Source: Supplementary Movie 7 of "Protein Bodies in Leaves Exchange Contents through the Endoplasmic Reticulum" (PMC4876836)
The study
The authors make Nicotiana benthamiana leaf cells produce foreign proteins fused to one of three tags (Zera, ELP or HFBI), which induces round protein bodies, and compare how these bodies form, move and relate to the endoplasmic reticulum.

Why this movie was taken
It is the photoconversion test for the HFBI tag. Abaxial leaf epidermal cells transiently express GFP-HFBI, imaged by confocal microscopy 4 days after infiltration. A 405 nm laser (20% power, 40 iterations) irreversibly converts GFP from its green to its red state; it is applied every 3 min inside the yellow circle (ROI-1). White boxes are regions where intensity was measured: one close to the circle, a small square and a wider rectangle further away. Panels: top left, red channel (converted GFP); top right, green channel (unconverted GFP); bottom left, merge; bottom right is empty. Printed clock runs from 0.00 to 42.87 min. Scale bar 10 µm.

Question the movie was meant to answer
What happens to the green and red signals inside and outside the irradiated circle over time?

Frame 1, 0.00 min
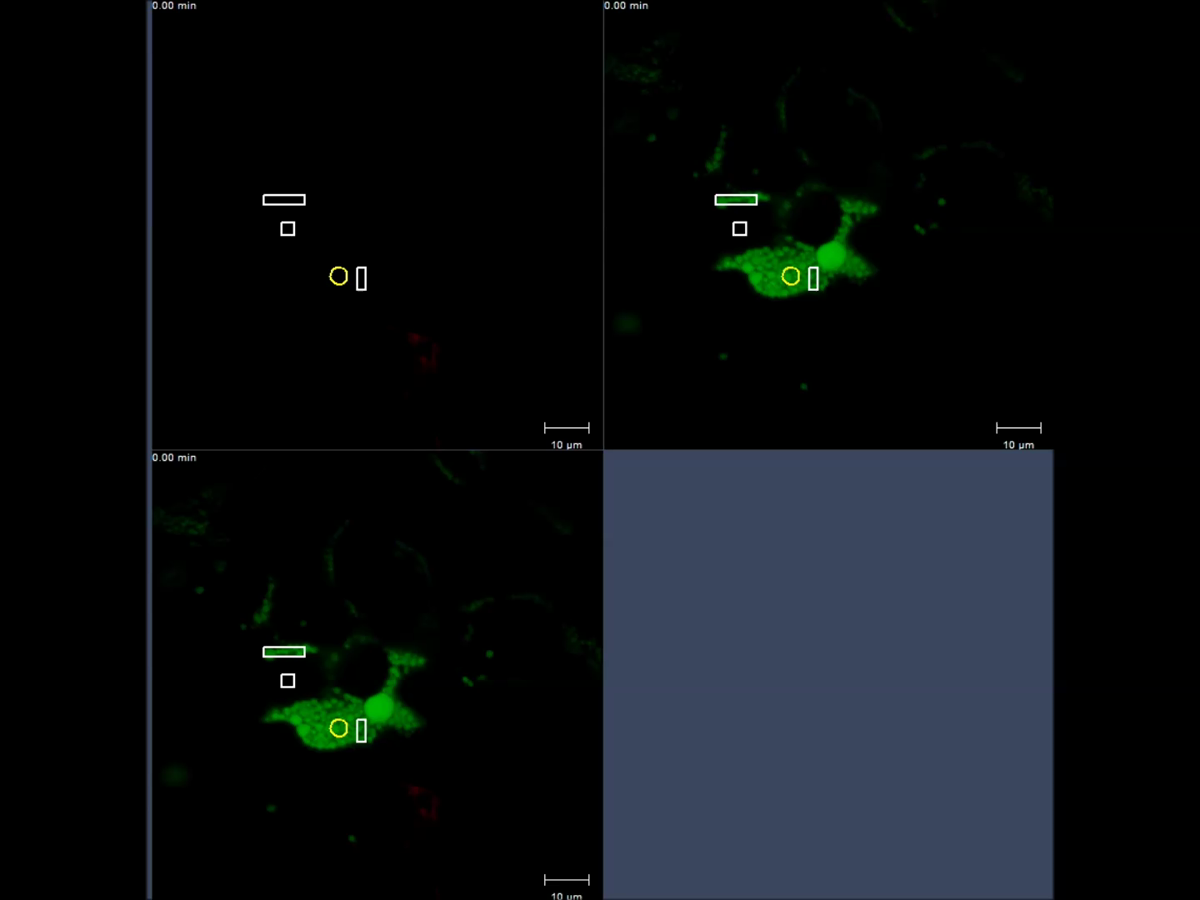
These leaf epidermal cells are making GFP fused to HFBI, a small fungal hydrophobin whose exposed hydrophobic patch favours self-association. In other work, such fusions enter the endoplasmic reticulum (ER) and, at high concentration, gather into round protein bodies. The ER is normally a continuous network through which soluble protein can diffuse. The open question is whether protein inside the bodies is sealed off or still exchanges with the ER and with other bodies. Irreversible conversion makes this testable in two ways: converted GFP-HFBI found outside the circle was either carried there or made there by stray laser light, and unconverted protein that returns to the circle after a pulse suggests resupply from outside.

At time zero, unconverted GFP-HFBI packs a granular mass of many small round bodies, with one smooth, much larger sphere beside them, about 6 µm across and probably an outsized protein body. Thin peripheral strands and scattered dots carry weaker signal, consistent with cortical cytoplasm pressed thin by the vacuole. The circle and the nearby box sit within the mass; the wide rectangle samples a separate bright strand, and the small square lies in a nearly signal-free area. No converted GFP is detectable in the circle. The faint patches in the red channel, away from the mass, are probably chlorophyll autofluorescence.

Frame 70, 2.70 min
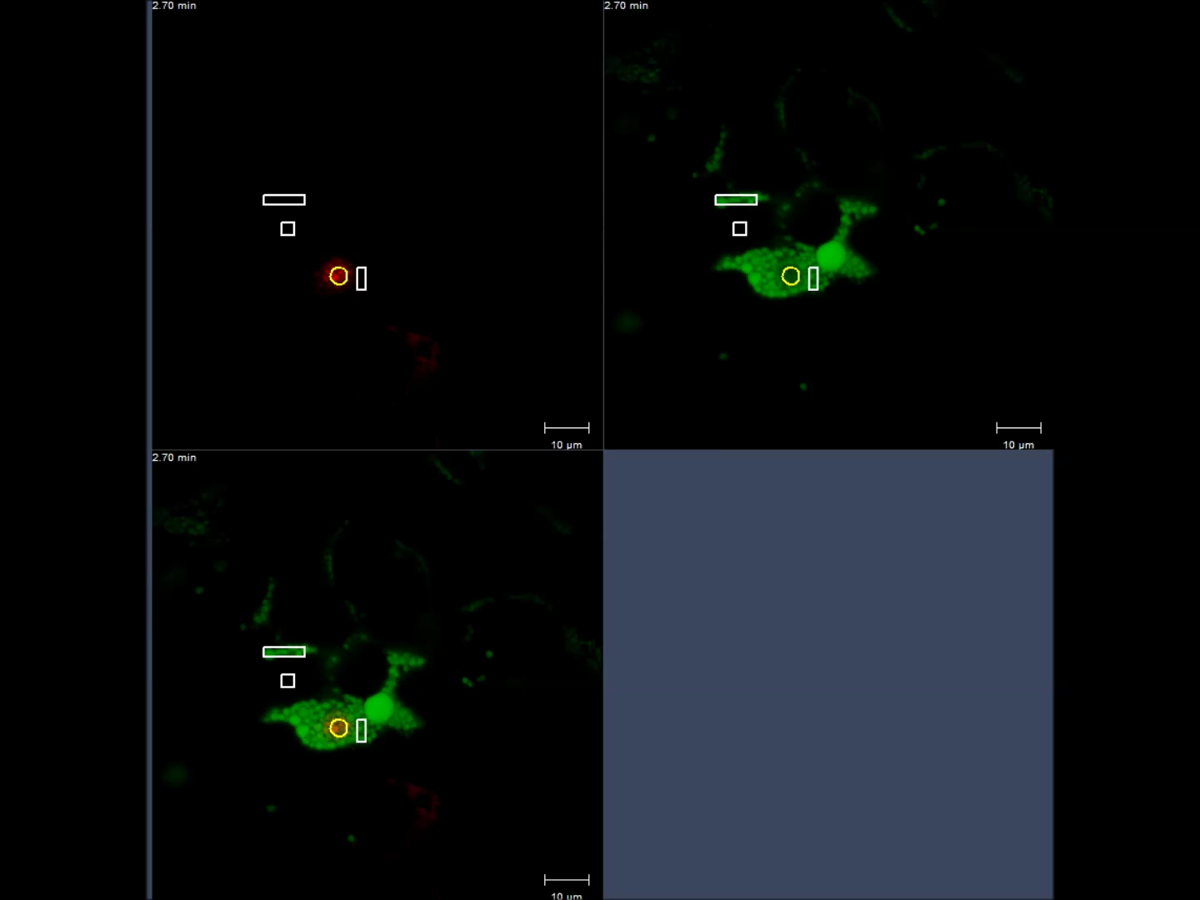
The first pulse converts a large part of the GFP-HFBI inside the circle, and unconverted protein then starts to return. Between 0.58 and 0.78 min, unconverted signal in the circle falls to about half its starting brightness and leaves a clear hole, which fills slightly by 2.70 min. Converted signal appears in the same image and loses nearly half its brightness by 2.70 min. Conversion of GFP is thought to be irreversible (PMC4493561), so reversion is unlikely. Loss of converted protein together with return of unconverted protein is what exchange with the surroundings should produce, through the ER or between touching bodies. Imaging bleach could add to the loss, and recovery of GFP from a dark state could add to the return.

Bodies just outside the circle are already faintly converted at 0.78 min and roughly double in brightness over the next half minute while the circle fades. Part of this halo therefore probably arrives after the pulse; the part present at once could be stray conversion or very fast transfer. No converted protein is evident yet in the nearby box, the large sphere or the distant strand.

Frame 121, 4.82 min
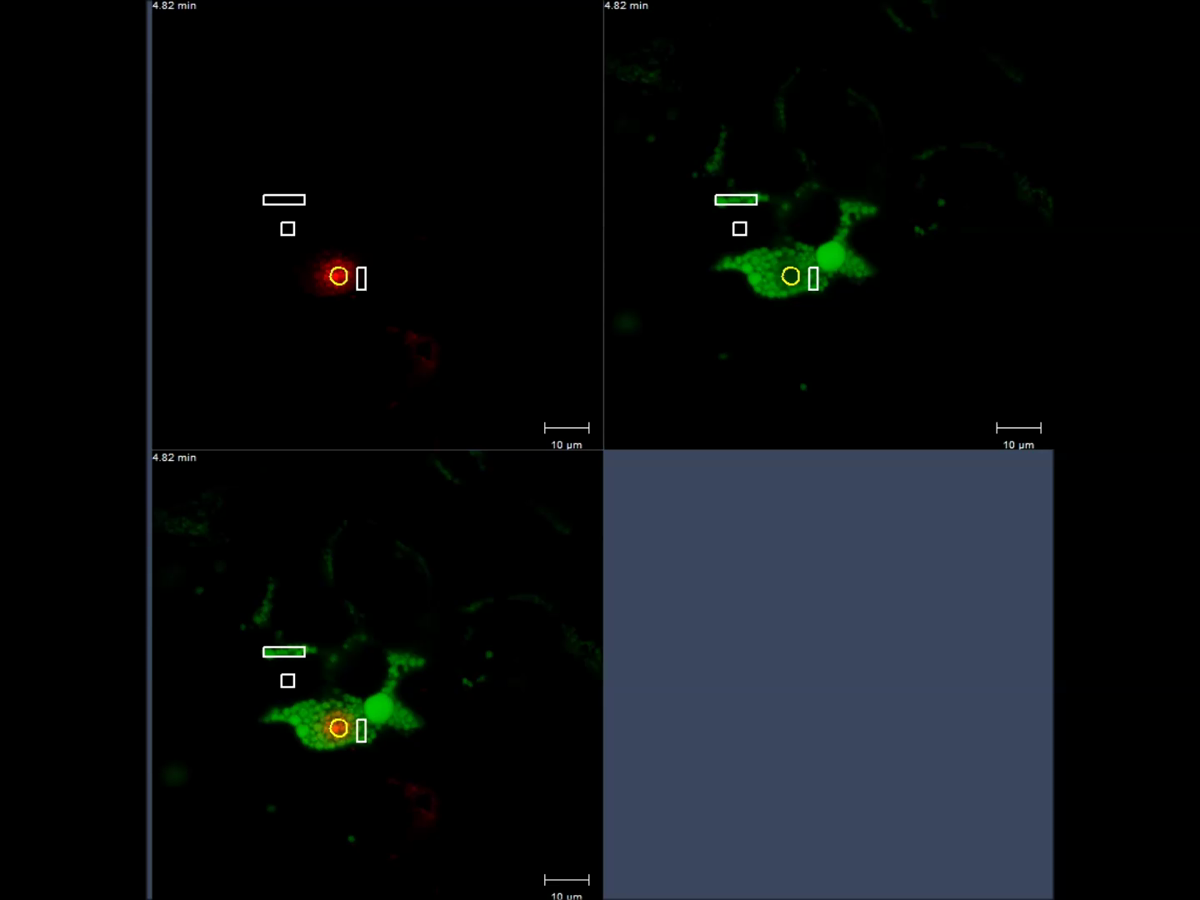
The circle refills partly with unconverted GFP-HFBI, and the second pulse then converts much of that supply. Unconverted signal in the circle climbs to nearly 60% of its starting brightness by 3.59 min, drops to about 36% by 3.78 min and is recovering again at 4.82 min. Converted protein shows the opposite course: it fades to 3.59 min, jumps with the pulse, and then declines in the circle. The bodies in the circle thus regain substrate within minutes, most simply by exchange with their surroundings, though this is slower than the seconds to minutes expected for soluble protein in an open ER lumen.

Flanking bodies gain a little more converted signal for about 0.3 min after the pulse while the circle is already dimming, which fits delivery from the circle. The labelled territory has grown and reaches further on the side away from the nearby box, where a first faint converted signal now shows. Scattered laser light may still account for the part of the halo present at once. The large sphere and distant strand show no converted protein, and unconverted protein in the tip of the mass is not reduced.

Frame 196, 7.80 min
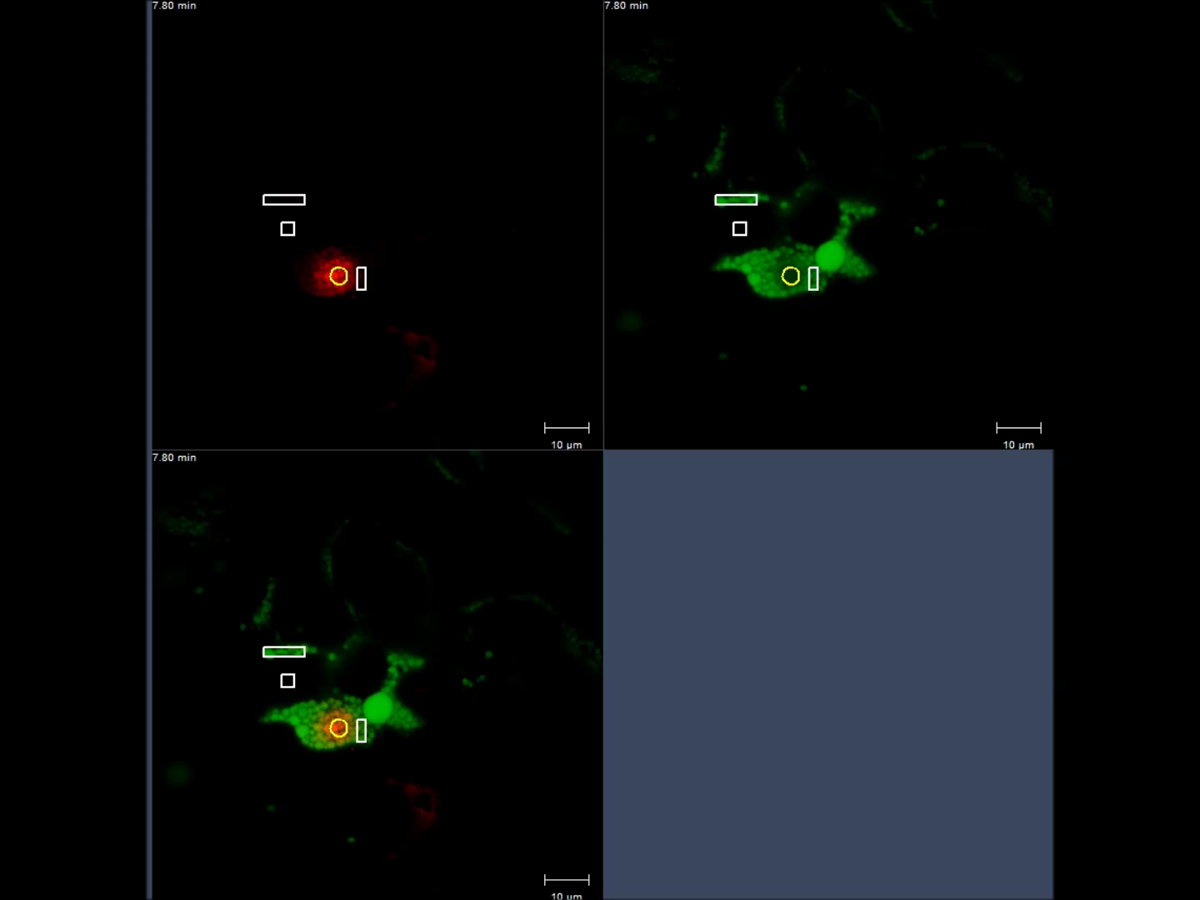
The third pulse enlarges the converted GFP-HFBI pool, after the circle has again taken in unconverted protein. Unconverted signal there recovers to about half its starting brightness by 6.57 min, falls to about 31% by 6.77 min and begins to rise once more by 7.80 min. This repeated refilling points to exchange between the irradiated bodies and their neighbours, although it does not make up the whole loss.

Converted protein fades gradually until 6.57 min, rises sharply, and now reaches bodies well beyond the circle. The converted zone is grainy, which suggests that the protein is entering or being retained in individual bodies rather than only filling the ER between them. It is also lopsided: it extends about 10 µm from the circle on the side away from the nearby box, but only about 6 to 7 µm on the other, although unconverted GFP-HFBI lies on both sides. Stray light should fall off more evenly, so this favours movement through better-connected bodies, probably via shared ER.

The nearby box now holds weak converted signal, and the first barely detectable traces appear in the large sphere and in the distant strand.

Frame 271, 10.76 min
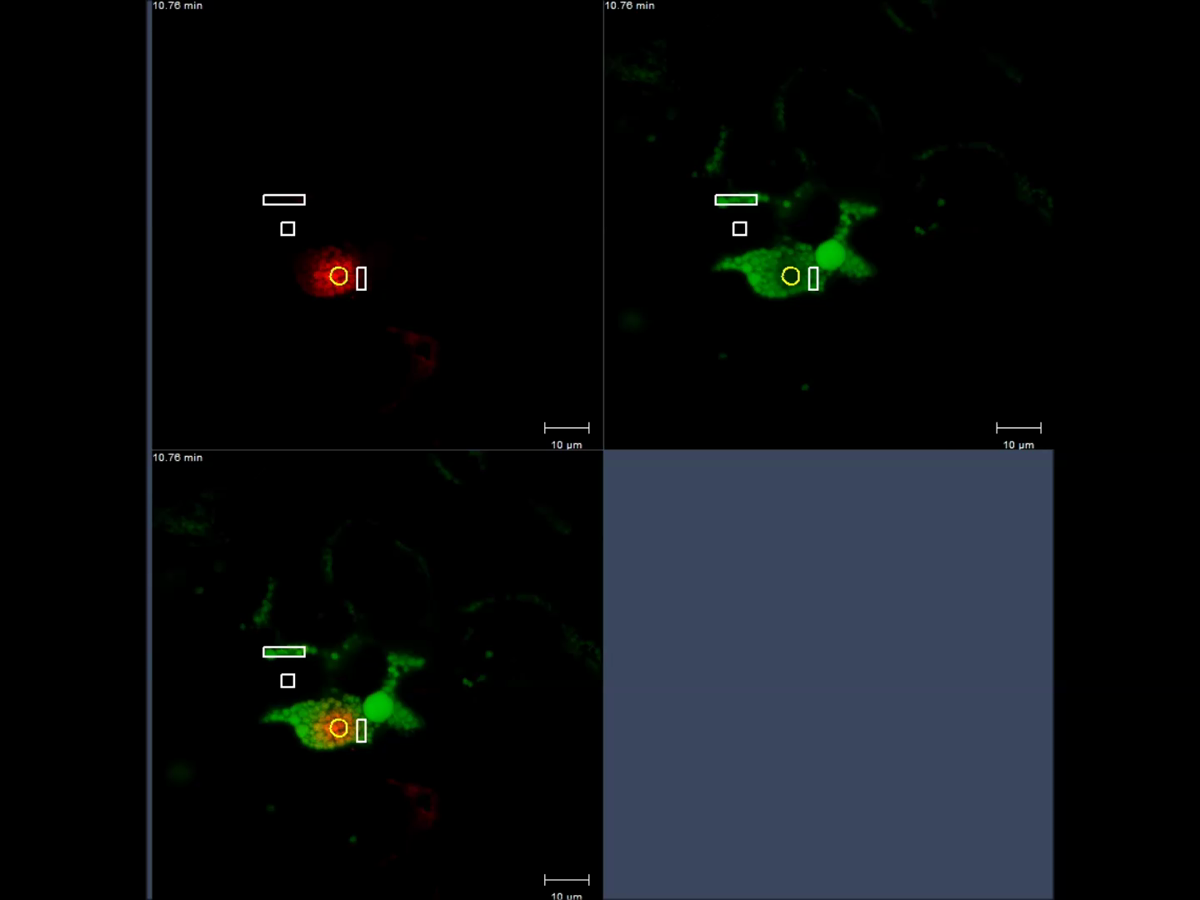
The fourth pulse tops up the converted GFP-HFBI, and the labelled territory widens somewhat as well as becoming richer. The pool dims from 7.80 to 9.12 min, brightens abruptly by 9.75 min, then fades slightly in the core by 10.76 min. The outlying bodies brighten with the core at first, then gain a little more over about 0.3 min while the circle no longer does. That short delay fits passage between bodies, but most of the rise comes with the pulse, so stray 405 nm light or transfer during the pulse cannot be excluded.

Unconverted GFP-HFBI gives a clearer sign of exchange. In the circle it recovers to about 46% of its starting brightness before the pulse, drops to about 29%, and is back to about 35% by 10.76 min. Individual round bodies stand out with dimmer gaps between them, so the protein is concentrated in bodies, as expected if HFBI self-association holds much of it there, yet those bodies still receive new protein.

The nearby box is now distinctly converted. The large sphere and the distant strand carry only faint converted traces.

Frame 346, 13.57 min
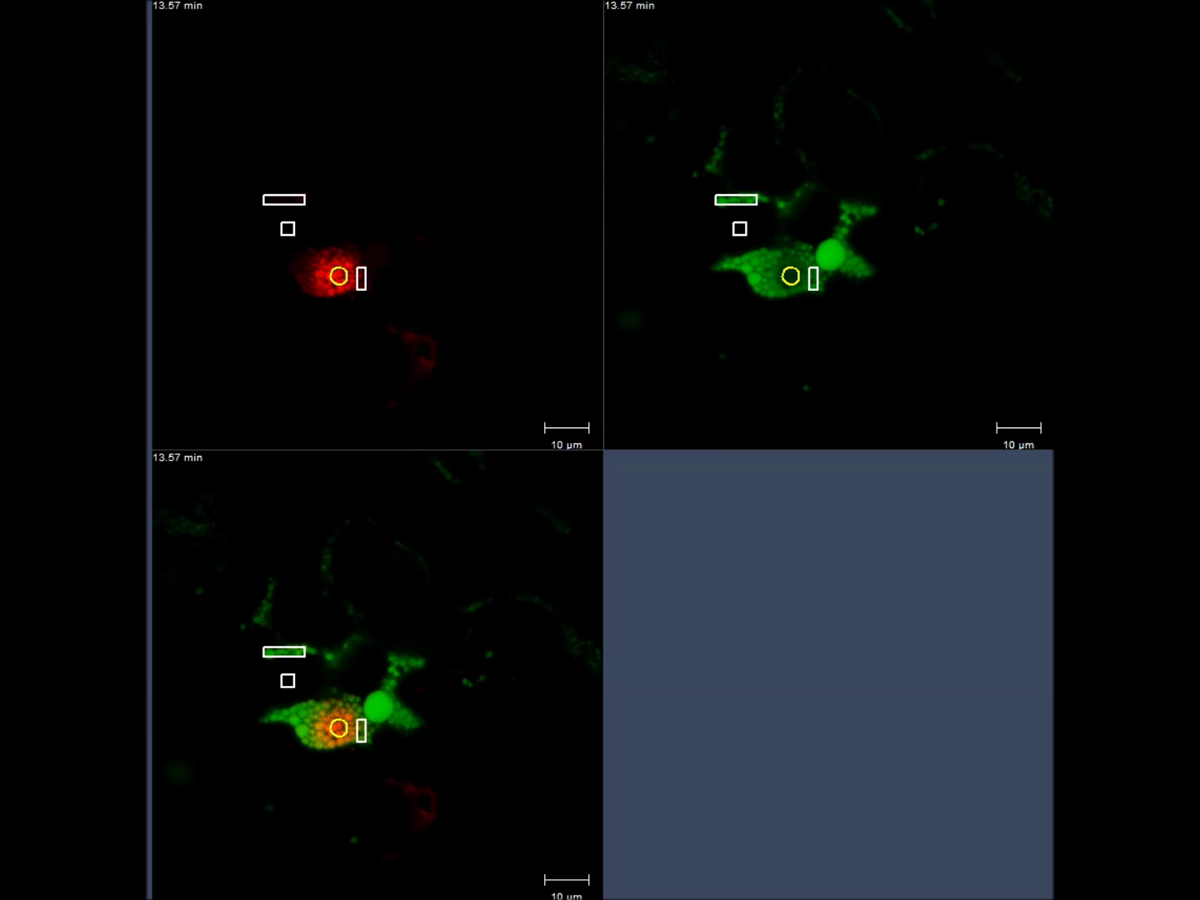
The fifth pulse enriches the converted GFP-HFBI pool again, and converted protein is now recognisable in the large sphere. The pool fades until 12.22 min, jumps by 12.70 min, then dims in the core by 13.57 min, ending brighter than after the fourth pulse. Losses between pulses therefore do not cancel each new input.

Unconverted GFP-HFBI in the circle recovers to about 43% of its starting brightness before the pulse, is cut to about 28%, and starts to rise again. Nearly all that each pulse now removes is regained within three minutes, so resupply keeps pace with conversion at this lower level.

The labelled bodies keep nearly the same packing, so converted protein is not being spread by bodies streaming away from the circle. Any exchange passes between stationary bodies, probably through connecting ER or direct contact.

The sphere's converted signal is weak but fills its round outline, and the strand in the wide rectangle carries a weaker trace. Both rise with the pulse, so stray conversion is possible alongside fast delivery. The sphere's unconverted store shows no drainage, as expected for a large reservoir receiving little.

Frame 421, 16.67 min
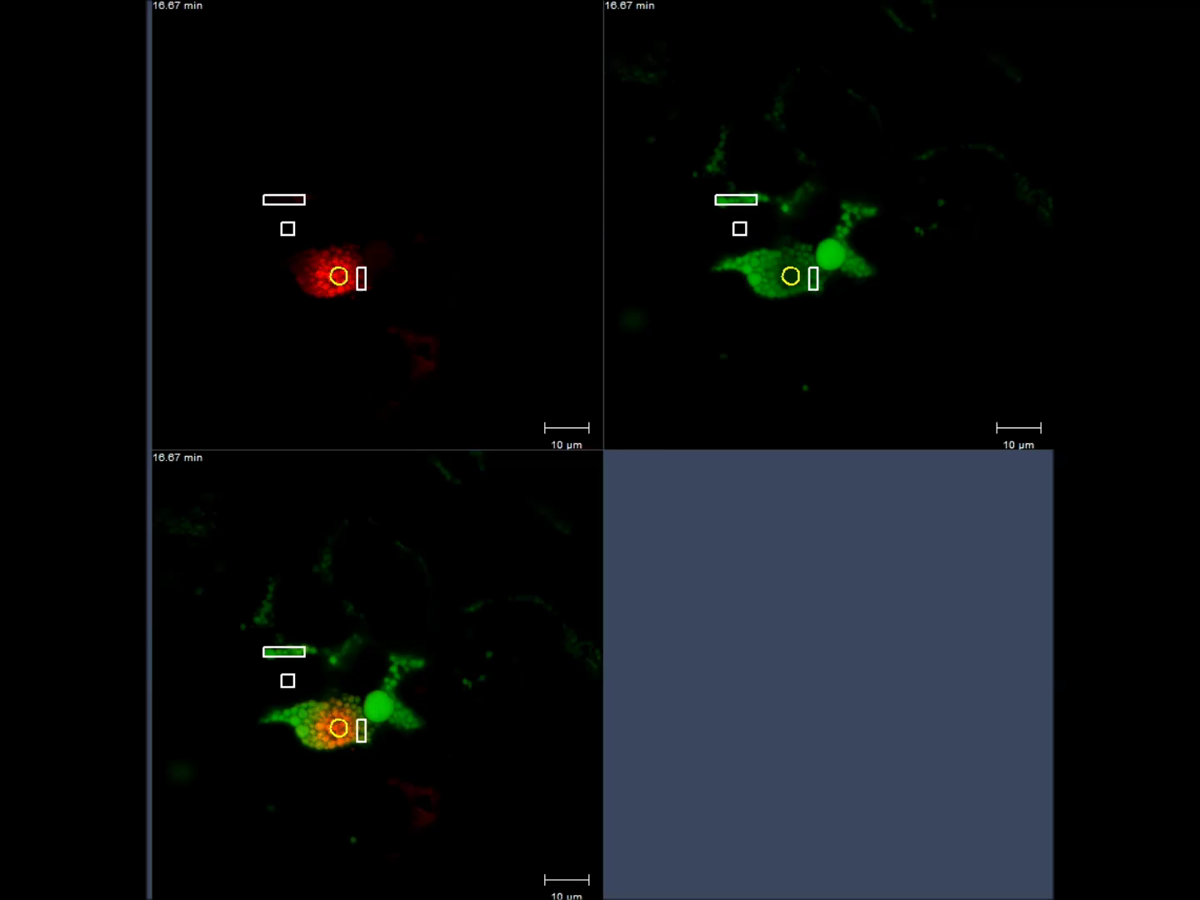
The sixth pulse again adds converted GFP-HFBI faster than it is lost, and the packed bodies are slowly becoming more alike. Converted protein dims until 15.02 min, rises sharply by 15.65 min, then declines by 16.67 min. Bodies flanking the circle are now nearly as bright as those inside it. Slow exchange would level the pool this way; stray light acting on better-stocked bodies at the edge could add to it.

The core is not simply running out of substrate. Unconverted GFP-HFBI in the circle climbs to about 42% of its starting brightness before the pulse, falls to about 28%, and has risen to about 34% by 16.67 min. Each pulse thus meets a partly renewed supply, most likely drawn from neighbouring bodies, whose unconverted signal declines over the same period.

Converted protein keeps extending into the nearby box and slightly further toward the tip of the mass. The large sphere and the distant strand also hold a little more converted signal than at 13.57 min, without visible loss of unconverted protein, so detectable exchange is probably no longer confined to the mass around the circle.

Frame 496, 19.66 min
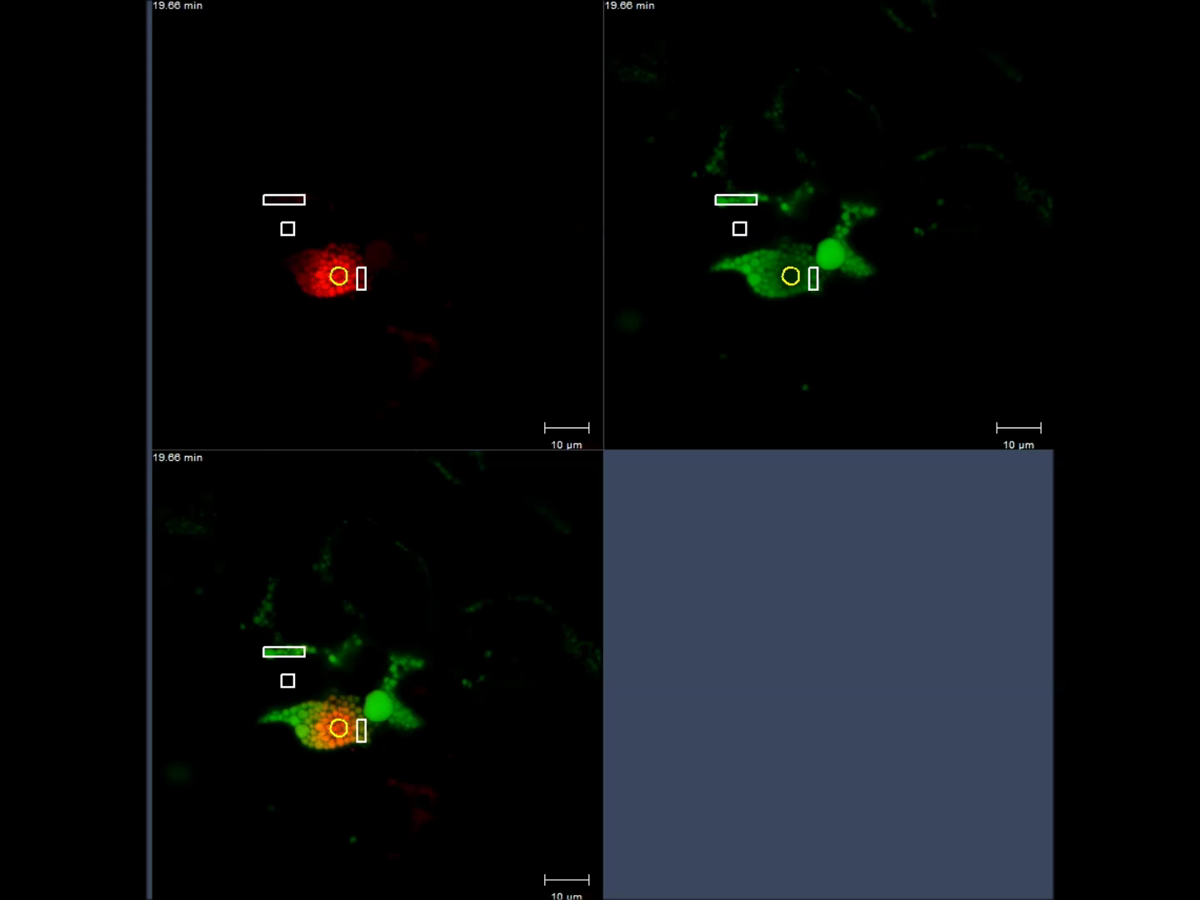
The seventh pulse adds converted GFP-HFBI most strongly in the circle, where the bodies had taken in more convertible protein. Unconverted signal there rises to about 41% of its starting brightness by 18.13 min, is cut to about 27% by the pulse and is creeping up again at 19.66 min. The repeated return of a similar amount suggests that the irradiated bodies draw steadily on the unconverted protein around them.

Converted protein dims until 18.13 min, brightens by 18.62 min and stays high at 19.66 min, when bodies on the flank toward the tip are as bright as those in the circle. Levelling across the mass therefore continues.

The large sphere now carries a clear, faint converted signal that fills its round outline. It was just as bright in unconverted protein at time zero without this signal, so spectral bleed-through alone is unlikely. Converted protein probably entered through ER connections, although weak stray conversion of such a concentrated store could look the same. Its unconverted pool shows no loss. The group of bodies beyond the sphere shows its first trace, and the distant strand a faint but distinct converted signal.

